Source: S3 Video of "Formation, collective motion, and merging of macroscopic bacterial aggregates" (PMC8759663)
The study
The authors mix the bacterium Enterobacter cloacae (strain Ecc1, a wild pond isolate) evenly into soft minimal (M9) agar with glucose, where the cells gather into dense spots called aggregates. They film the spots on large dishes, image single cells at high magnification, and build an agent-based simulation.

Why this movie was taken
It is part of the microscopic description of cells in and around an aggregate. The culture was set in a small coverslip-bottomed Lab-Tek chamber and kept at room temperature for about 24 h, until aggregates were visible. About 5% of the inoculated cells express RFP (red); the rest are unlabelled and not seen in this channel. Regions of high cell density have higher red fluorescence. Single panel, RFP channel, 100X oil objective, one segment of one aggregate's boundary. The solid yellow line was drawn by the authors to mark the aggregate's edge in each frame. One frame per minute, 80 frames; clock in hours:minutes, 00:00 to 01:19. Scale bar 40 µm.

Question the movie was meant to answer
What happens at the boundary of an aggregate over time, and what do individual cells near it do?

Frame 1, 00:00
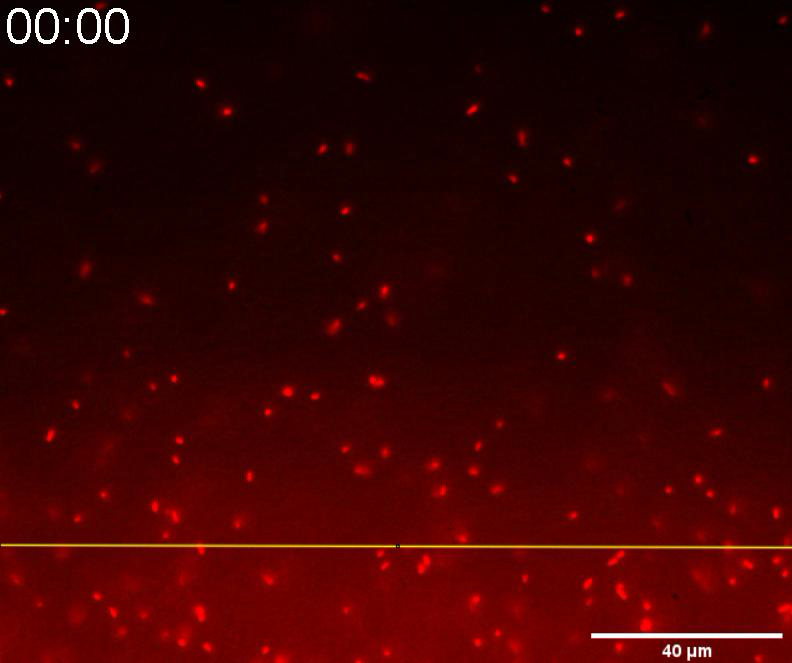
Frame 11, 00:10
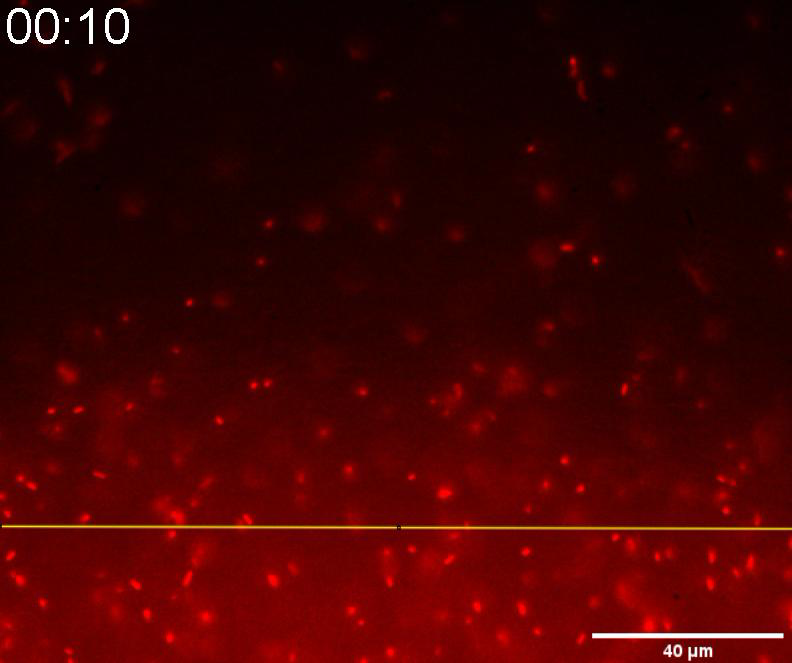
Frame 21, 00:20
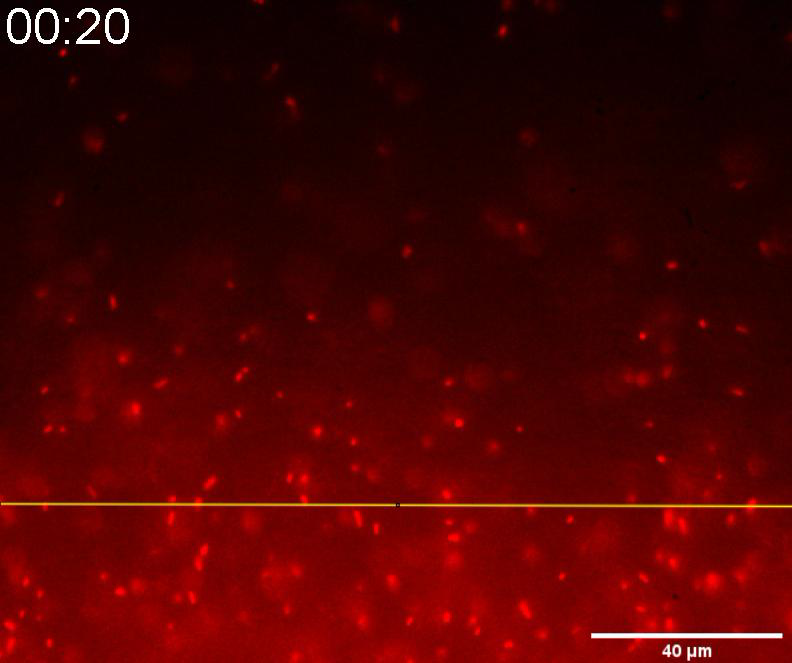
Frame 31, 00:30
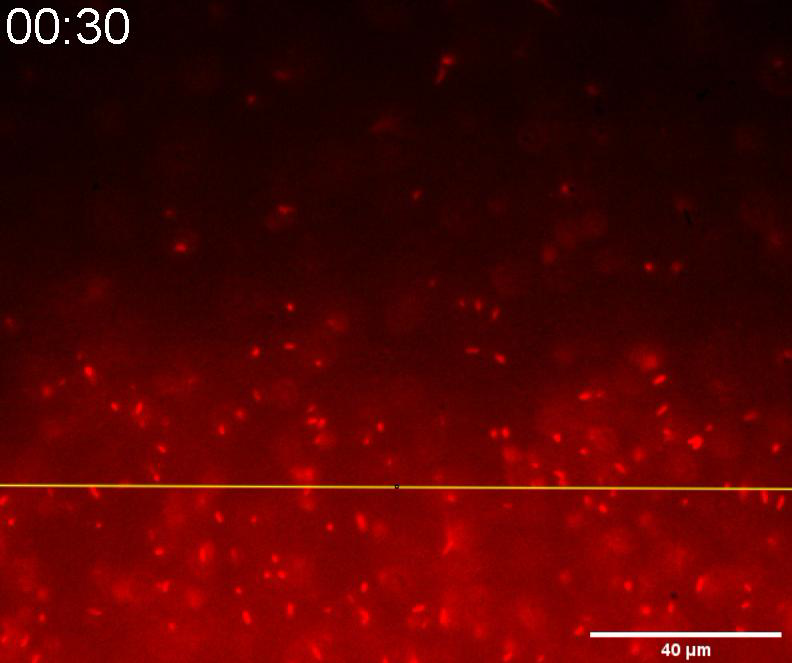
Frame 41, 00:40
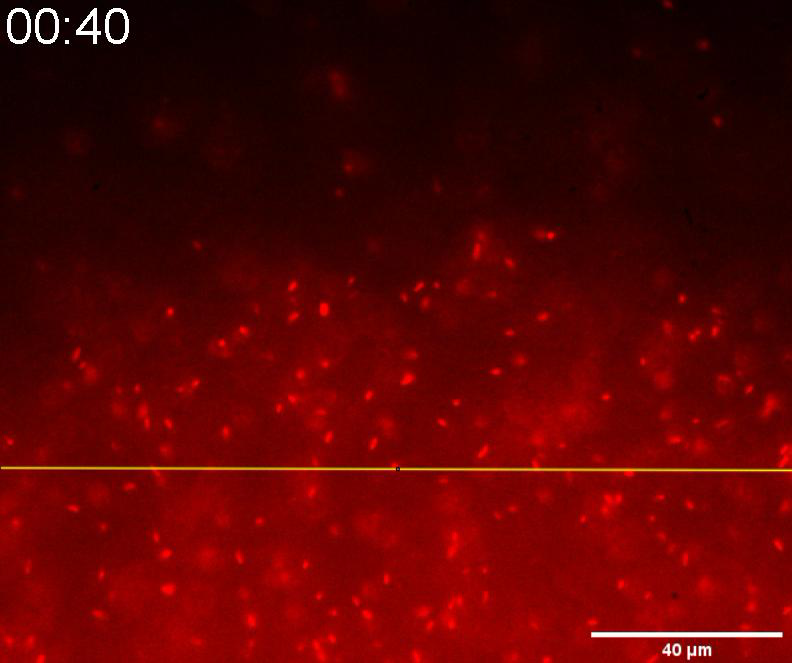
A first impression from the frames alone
Loss of movement runs ahead of crowding: two nested fronts instead of one edge. Frames: far cells are replaced from minute to minute, while cells in a band ahead of the line already keep their places and are later overtaken without moving (19 of 27 followed from 00:40 to 00:50). Inference: arrest is not simply a result of reaching the dense interior. The aggregate may have a mobility front tens of micrometres ahead of its density front. A density-only edge misses it. A chemotactic aggregate of freely moving cells would be expected to keep exchanging cells at its margin, so persistent arrest in the outskirts calls for an added ingredient such as a diffusing stop signal, local oxygen or energy loss, adhesion or tight mesh.

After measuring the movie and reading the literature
Cells stop at the clump's edge, not before
Bacteria sit still 14 to 35 micrometres outside the yellow line in this video, but the line was drawn inside the dense clump, and in the later part of the film, where it could be tested, the still cells begin no farther out than the crowding does.

Limits first. The claim that arrest does not run ahead of crowding is tested for one aggregate edge, from 27 to 79 minutes. Earlier, my intervals allow a lead of up to 20-25 um. The second movie gives a split answer. Nothing here tests what stops the cells.

The first reader saw cells keeping their places ahead of the yellow line and proposed a mobility front ahead of a density front. The still cells are real. After drift correction about nine in ten positions well inside the line were still occupied a minute later; in the first 20 minutes almost none were beyond 45 um, with chance at most 0.10. The half-held position lies 14-35 um ahead of the line in 10 of 10 windows. The rim is present from the start, and 86 held chains were later passed by the line. In the reader's band at 00:40, 23 of 67 spots lasted ten minutes, fewer than the 19 of 27 reported.

The line, however, is not the density edge. S7's image is frame 1 of this movie, cell for cell, carrying a boundary the authors traced; it matches my own Otsu edge and lies about 25 um ahead of the S3 line. I then compared the mobility front with the rise in in-focus cell number, in a coordinate that follows the curved front. In 12 of 12 overlapping fits mobility trails by 4-11 um in point value. After 27 minutes the upper limits on a lead are at most 3.6 um; where half the cells are held, density has already risen 60-73% of the way.

Against this: distance to the line predicts holding nearly as well as brightness (AUC 0.858 and 0.865), so density control is not proven. In the last four windows mobility lies 7-27 um outside my Otsu edge, probably because the aggregate fills the view. In S4, a receding edge, held texture lies inside the onset of dense texture in 11 of 11 windows, yet outside the half-point of phase brightness in 11 of 11.

The paper already reports cells joining the advancing edge and losing motility, citing this movie, and models it as a threshold switch; its S3 Appendix names an excreted factor or oxygen loss as equivalent routes. Nearest elsewhere, confined E. coli form an immotile core bounded where oxygen runs out. Left as new is a held-fraction profile and a caution: the S3 line should not be read as the aggregate's edge. Labelled cells are 5% and background is blurred, so the direction of cause between arrest and density stays open.

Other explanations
1. Mobility front tens of um ahead of density: about 4%. For: early windows cannot exclude it; S4 brightness. Against: 27-79 min limits of at most +3.6 um, S7 edge.
2. Small lead (under about 10 um), or a lead only before 27 min: about 10%. Not excluded early; point values lean the other way (12 of 12 fits).
3. Held cells are chance re-occupation: under 1%. Chance 0.00-0.10 against 0.5-0.9 observed.
4. Late lead over my Otsu edge is real: about 3% (part of 1 and 2). In the same period the count front is level with or outside the mobility front; inference: Otsu fails once the aggregate fills the view.
Cause (diffusing signal, oxygen, energy, adhesion, mesh): untested and not ranked. These are compatible with coincident fronts as well as nested ones.

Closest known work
PMC8759663 (source, opened): same movie, same transition at the boundary. Left as new: a held-fraction profile and the finding that the S3 line sits about 25 um inside the authors' own traced edge at frame 1.
PMC12541401 (opened in passages), nearest other: confined E. coli form a concentrated immotile core and a dilute motile shell, oxygen reaching zero at the core's periphery. Same: a motility boundary coinciding with a density boundary. Differs: species, droplets rather than agar, steady core, measured oxygen.
PMC6448878 (abstract only, not opened): E. cloacae complex swarm bands and single-cell motility; not arrest at aggregate edges.

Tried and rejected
Otsu or half-maximum as sole density edge: drifts once the aggregate fills the view. Steepest brightness gradient: noisy. Line-frame count fit for 20-29 min: gave +19.5 um mobility lead, interval -18 to +66, too loose to use but against my reading; repeated with a front-following coordinate at three thresholds. AUC gain of 0.002 from adding line distance: no longer used as proof, since line distance alone does nearly as well. S4 phase brightness as density: not calibrated, disagrees with texture. No near-duplicate consecutive frames; saturated pixels 0.3-0.4%. S5 viewed only: its immotile cores with motile halos are model rules, not evidence.

